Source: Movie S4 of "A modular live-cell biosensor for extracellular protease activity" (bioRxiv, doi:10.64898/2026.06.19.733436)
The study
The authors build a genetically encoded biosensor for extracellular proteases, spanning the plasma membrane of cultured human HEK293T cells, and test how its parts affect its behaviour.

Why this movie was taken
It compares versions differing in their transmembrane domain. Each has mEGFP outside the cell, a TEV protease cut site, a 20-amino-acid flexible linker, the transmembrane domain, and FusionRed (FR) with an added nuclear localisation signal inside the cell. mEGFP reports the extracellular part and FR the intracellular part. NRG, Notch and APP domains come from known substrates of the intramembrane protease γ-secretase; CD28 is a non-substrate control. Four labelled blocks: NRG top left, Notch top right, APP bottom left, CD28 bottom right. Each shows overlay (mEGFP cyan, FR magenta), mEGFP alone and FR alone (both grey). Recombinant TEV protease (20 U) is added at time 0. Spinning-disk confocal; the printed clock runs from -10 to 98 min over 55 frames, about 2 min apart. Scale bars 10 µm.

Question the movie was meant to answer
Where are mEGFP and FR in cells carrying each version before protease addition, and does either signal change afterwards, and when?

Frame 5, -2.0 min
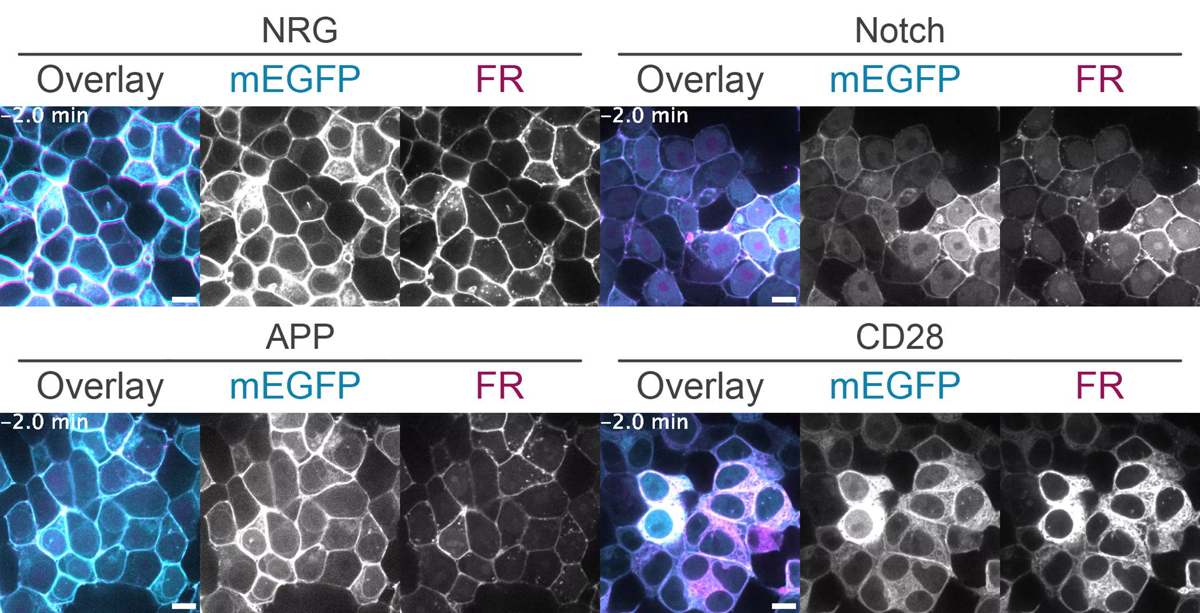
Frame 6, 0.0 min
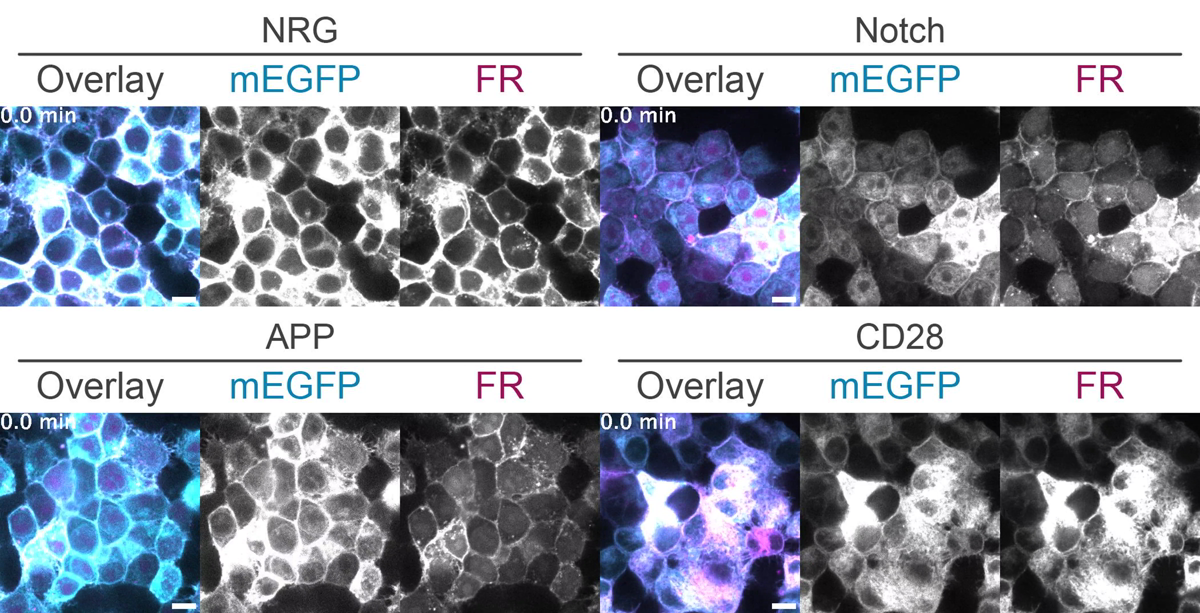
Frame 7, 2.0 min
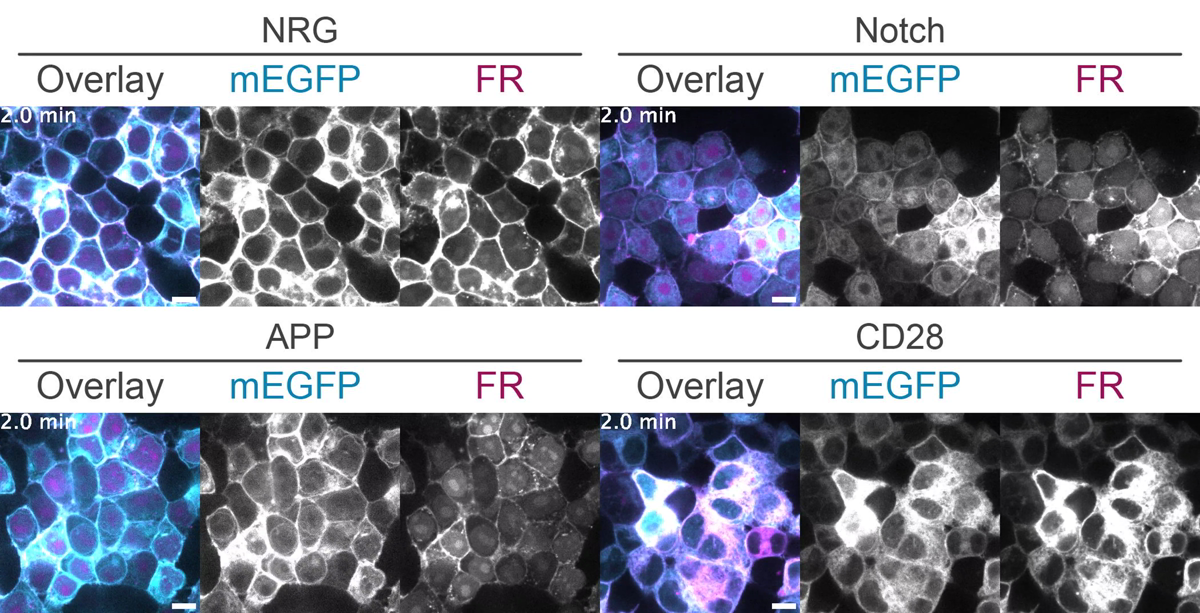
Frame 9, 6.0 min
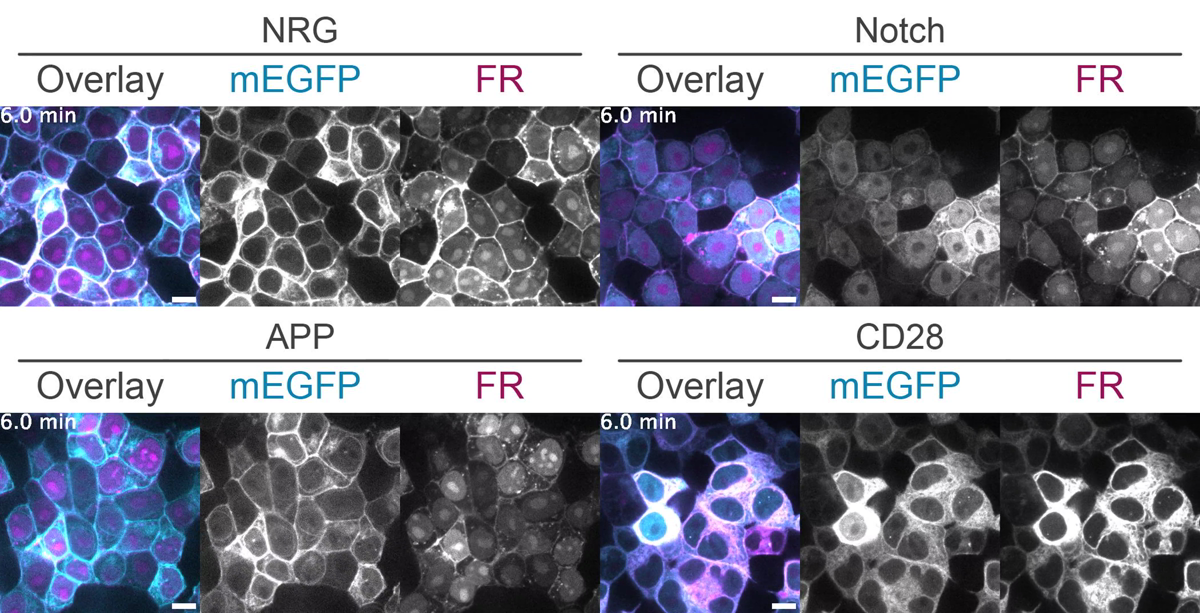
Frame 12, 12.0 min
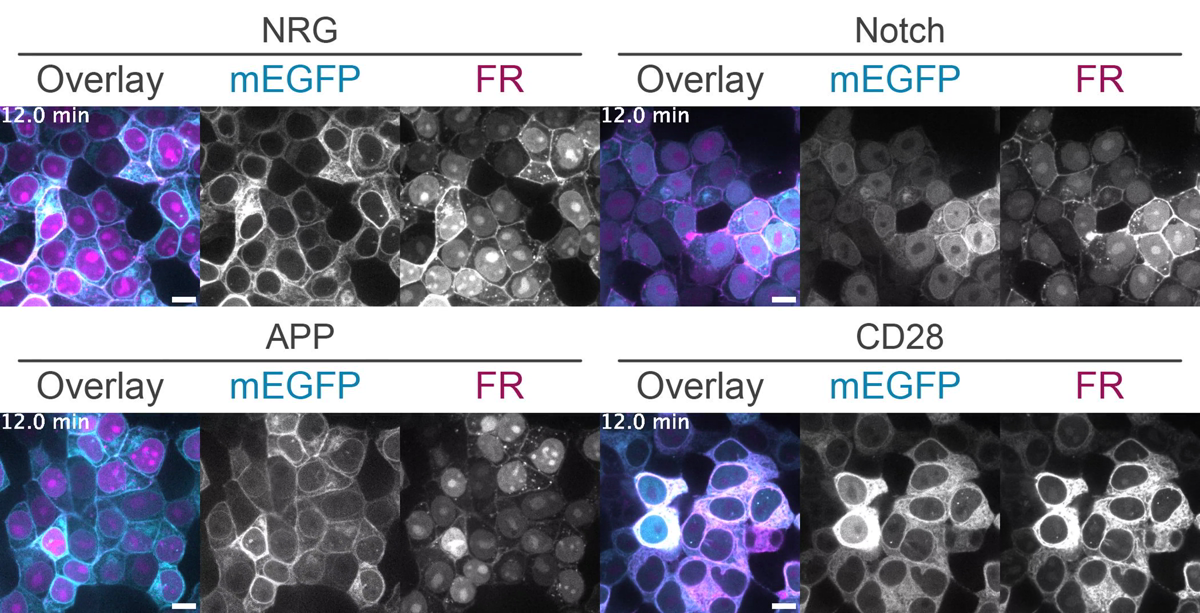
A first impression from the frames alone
APP borders lose FR before they lose mEGFP, the reverse of the expected order. Seen: at 2-8 min APP borders have become FR-poor and nuclei are near their FR plateau, yet mEGFP still outlines cells and fades until about 22 min. If shedding must precede FR release, border mEGFP should fall at least as fast as FR. Inference: cut ectodomain may linger in tight intercellular clefts; much surface sensor may carry FR that is not yet fluorescent; some FR may be released without shedding; or nearby internal mEGFP may blur the border.

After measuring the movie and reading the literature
APP sensor's inner tag seems to leave first
In the single field showing the APP version of the sensor, the inner red tag faded from 36 of 46 measured border pieces before the outer green tag, the reverse of the expected order, but the lead is weak away from nuclei, is absent without background subtraction, and is not seen in four fields of the NRG version.

The sensor should lose its tags in order: TEV cuts off mEGFP, then γ-secretase releases FR. Border FR should never fall below border mEGFP. The first reader saw the reverse in APP and in NRG.

What would settle it could not be run: a second APP field, raw unclipped data, an APP no-site control, and APP with a γ-secretase inhibitor. The free-edge test for trapped mEGFP was run and is undecided (13 pieces). Several results speak against the claim: raw APP border signal shows no FR lead, the lead away from nuclei is 0.10 with a CI touching zero (17 of 25 pieces), and the paper's own APP curves, read by eye, show none.

With local subtraction the APP field does show it. At 4-8 min FR was below mEGFP in 36 of 46 unclipped border pieces and 12 of 14 blocks. Half-times were 8.2 min for mEGFP and 3.5 min for FR (lag CI 3.1-6.8), and 8.1 and 3.1 min by a second measure. APP nuclei filled early: half of the rise after t=0 by 4 min, against a quarter in NRG.

NRG does not show it: 57 of 160 pieces over four fields in Movies S3-S6, with negative medians in each. Its apparent lead came from clipped mEGFP. CD28 gave 16 of 31 and the no-site control 41 of 64 with a median near zero. The method does see the known DAPT separation.

I first suspected light from nuclei filling with FR. The lead is larger beside nuclei (0.38), and APP has the weakest FR borders and the most flank light. But synthetic nulls with flank light gave 0.05 and -0.06 against 0.20 observed. These nulls are simple models, so the artefact is weakened, not excluded. I put a real lead in this field at about 60%.

The cause is untested. If the lead is real, cut mEGFP lingering at borders, with quick FR release from APP, fits best, since mEGFP loss has one pace in APP, NRG and DAPT-treated cells. Release without shedding is possible, as known for APLP1 but denied for APP (PMC5789831).

The nearest opened paper is N-CISSOR (PMC4929465), a two-colour NRG1 shedding sensor; it does not cover APP. The source paper plots APP curves in Fig. S4b and endpoints in Fig. 1i, and reports mEGFP first for NRG in Fig. 2g, but does not discuss the order for APP. My search was limited. What is left as new is one unexplained APP field, nothing wider.

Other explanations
1. Measurement effect from released FR beside thin, weak borders (about 40%). For: the lead is 0.38 near nuclei and 0.10 away, is absent in raw signal, and APP has the weakest FR borders (24 grey levels vs 30-56 in NRG) and the largest flank gain (0.73 vs 0.12-0.35 of border height), a range the NRG fields do not cover. Against, from my own tests: synthetic nulls with added flank light gave 0.05 and -0.06, not 0.20; flank gain hardly predicts the lead (rho 0.18); the earlier null gave -0.04, and 0.01 near nuclei. My first draft made this the main cause; these tests do not support that.
2. FR released from the APP sensor without shedding (about 15%). For: nuclear signal before TEV (paper text); APLP1 does this (PMC5789831). Against: that paper says APP does not; it would have to start on TEV addition. The no-site control exists only for NRG; I saw none for APP, nor an APP inhibitor test.
3. FR not yet fluorescent on some copies, or internal mEGFP blur (about 10% together). Different maturation alone changes amplitude, not normalised order, if all copies are cut alike (inference); late mEGFP after subtraction is about 0.05-0.1.
4. mEGFP clipping: explains the NRG sighting, not APP, where clipped pieces were excluded.

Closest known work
PMC4929465 (opened, passages), nearest: N-CISSOR, NRG1 with mCherry outside and GFP inside, live in HEK293T. Same two-colour logic; differs in reporting a ratio after PMA, with no APP domain and no order of intramembrane release in the passages read.
PMC5789831 (opened, passages): APLP1 cut by γ-secretase without shedding; says APP is not. Biochemistry.
PMC7235286 (not opened; search summary): FRET sensors of γ-secretase activity in live cells.
Left as new: only the reversed order in one APP field, unexplained.

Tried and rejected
- Wide-flank contrast: nuclei in the flanks and clipped mEGFP gave a false NRG lead; replaced.
- All contacts without excluding clipped pixels: same fault.
- 'Mostly nuclear light' as the main explanation: not reproduced by synthetic nulls; demoted.
- Free edge versus contact: too noisy in APP to test trapping.
- Over 6-12 min the no-site control gives 0.08 [0.01, 0.16], not far from APP 0.12 [0.06, 0.18], so that window was dropped for 4-8 min, where no-site is 0.01-0.04. The window was chosen after seeing the data.
- S5 panels are 100 px wide and registration fails after about 12 min; used early only.
- Valley-contrast nulls fail where FR stays on the membrane (PBS -0.47).
- Positive check: DAPT separates mEGFP (6.9 min) from FR (22.5 min).
- One script failed and was rerun.

